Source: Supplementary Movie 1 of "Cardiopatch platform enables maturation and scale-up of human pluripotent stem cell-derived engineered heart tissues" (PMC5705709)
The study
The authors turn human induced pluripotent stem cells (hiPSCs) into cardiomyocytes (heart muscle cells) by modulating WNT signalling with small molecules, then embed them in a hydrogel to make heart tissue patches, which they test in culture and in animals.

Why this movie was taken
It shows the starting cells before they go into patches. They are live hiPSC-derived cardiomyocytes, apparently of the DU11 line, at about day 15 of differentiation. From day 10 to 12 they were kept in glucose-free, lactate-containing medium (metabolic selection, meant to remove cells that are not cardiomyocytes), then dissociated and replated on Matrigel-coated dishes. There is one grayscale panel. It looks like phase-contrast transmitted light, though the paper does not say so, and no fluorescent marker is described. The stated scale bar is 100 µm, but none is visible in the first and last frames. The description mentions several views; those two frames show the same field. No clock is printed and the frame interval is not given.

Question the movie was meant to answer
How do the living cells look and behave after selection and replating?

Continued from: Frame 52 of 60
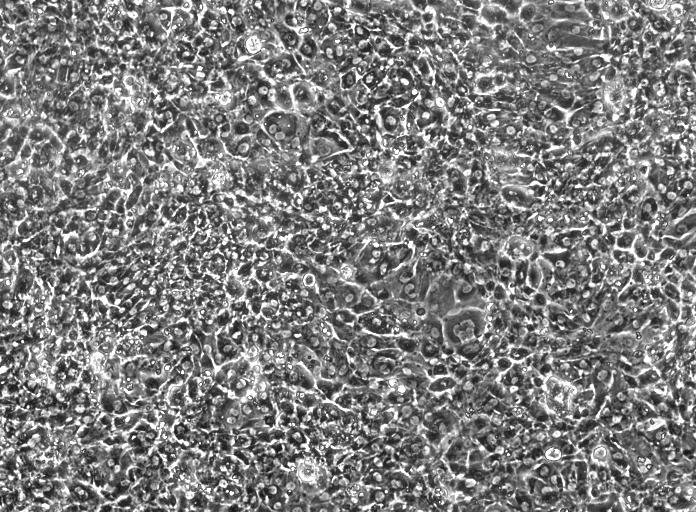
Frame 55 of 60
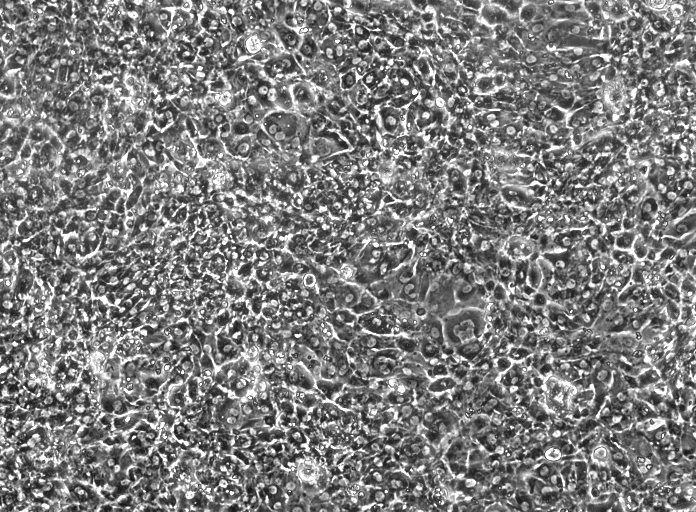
The sheet completes the fast part of its second relaxation, with displacement falling from a little over a quarter to about a seventh of its peak. The bright wedge-shaped junction, the refractile cluster, the elongated dark cell and the spindle-shaped cells settle back close to their resting places. From here the return is slow.

The fast fall and slow tail repeat those at frames 20 to 24, so the sheet has now contracted and relaxed twice with nearly the same time course. The second fall comes very slightly later after its peak than the first, so the beats are similar but not identical. Such small differences are expected of living tissue and also show that the second beat is not the first one replayed. Attachment survives both cycles without visible damage.

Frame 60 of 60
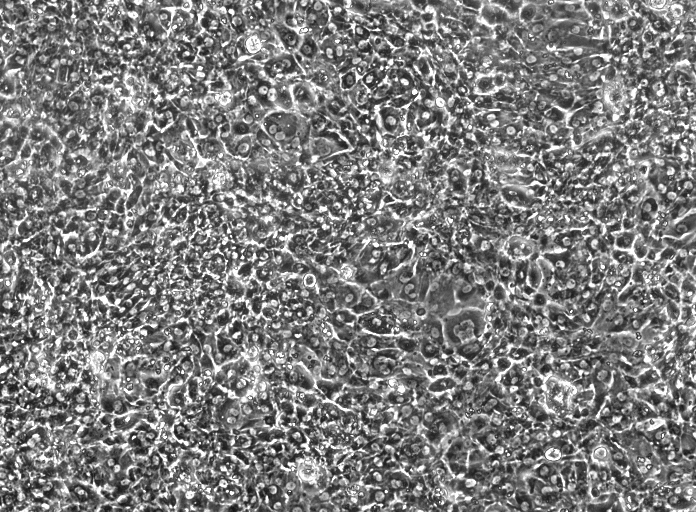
The sheet ends the movie back near rest after its second complete contraction and release. The cell with the dark perinuclear ring, the large oval cell, the paired elongated cells, the vacuolated-looking round cell and the lobed nucleus lie close to where they began, and the slow tail of recovery continues, with less than a tenth of the peak displacement left.

Taken together, the movie shows a dense, stably attached sheet that beats. The cells move in many directions at nearly the same time, so local contraction is coordinated without a common axis, and a few large flat cells of uncertain identity move little of their own accord. Coordination over the field makes electrical coupling likely, but mechanical pulling between neighbours could contribute, and voltage or calcium imaging would be needed to separate them. Two beats give one interval, so the rhythm's regularity and the beat rate remain unknown.

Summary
Lactate-selected human cardiomyocytes reattached as a dense, nearly continuous sheet that beats twice in 60 frames, with no visible division, crawling or detachment. The sheet rests to about frame 8, contracts to a peak at frames 15 to 16, relaxes quickly to about frame 21 and then recovers slowly. It rests until frame 40, contracts again to a peak at frames 47 to 48 and is close to rest by frame 60. Known cardiomyocyte physiology explains such a cycle: depolarisation admits calcium, crossbridges shorten the cells, and calcium removal lets them return.

Each displacement is small, at most about a fifth of a nuclear width for most structures, so neighbouring frames look alike. The brief state is almost certainly contraction and the long one rest, given the fast rise, fast fall and slow tail. Phase contrast changes more than sideways movement explains, probably because shortening cells thicken.

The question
The replated cells look well attached: dense, mostly small, with clear nuclei, locally aligned without a common axis, and accompanied by a few large flat cells and refractile, probably dead, bodies. They beat, and distant regions do so nearly together: most reach half their displacement within about three frames of one another, in an order that repeats on the second beat. The two beats are about 32 frames apart. One interval does not establish a rhythm, and the beat rate needs the frame interval. Opposed local directions and a nearly fixed field rule against stage movement, and steady sharpness makes focus drift unlikely. Small timing differences between the beats argue against repeated footage. The movie reports neither voltage nor calcium, so electrical coupling is likely but not shown, and purity cannot be judged. All 60 frames show one field.

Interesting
First, patches that draw together lie beside patches that are pulled apart, each by a few per cent in area, with almost no net change over the field. Stronger cells probably stretch weaker neighbours while the dish fixes overall size. Other hiPSC-cardiomyocyte monolayers on rigid surfaces show uneven contraction despite identical action potentials, and modelling links it to cell-to-cell differences (PMC9299844). I am confident of the deformation, less so of its cause. Calcium imaging with traction-force mapping, on stiff and soft gels, would test it.

Second, the cells do not retrace their path on relaxing. The flat binucleate-looking cell moves slightly farther after the peak, and a nearby refractile body swings past its resting place, in both beats. Staggered activation and release would do this. The repeat makes the finding firm, but which cells drive it is unknown. Local calcium recordings compared with motion would show whether late movers are active or dragged.

Third, one large flat cell keeps a lobed or clustered nucleus that moves least of the structures followed. It could be a weakly contractile polyploid or multinucleated cardiomyocyte, a non-myocyte that survived selection, or simply a firmly spread cell. The shape and low movement are clear; identity is uncertain. DNA content and membrane staining with troponin T and fibroblast markers would decide.

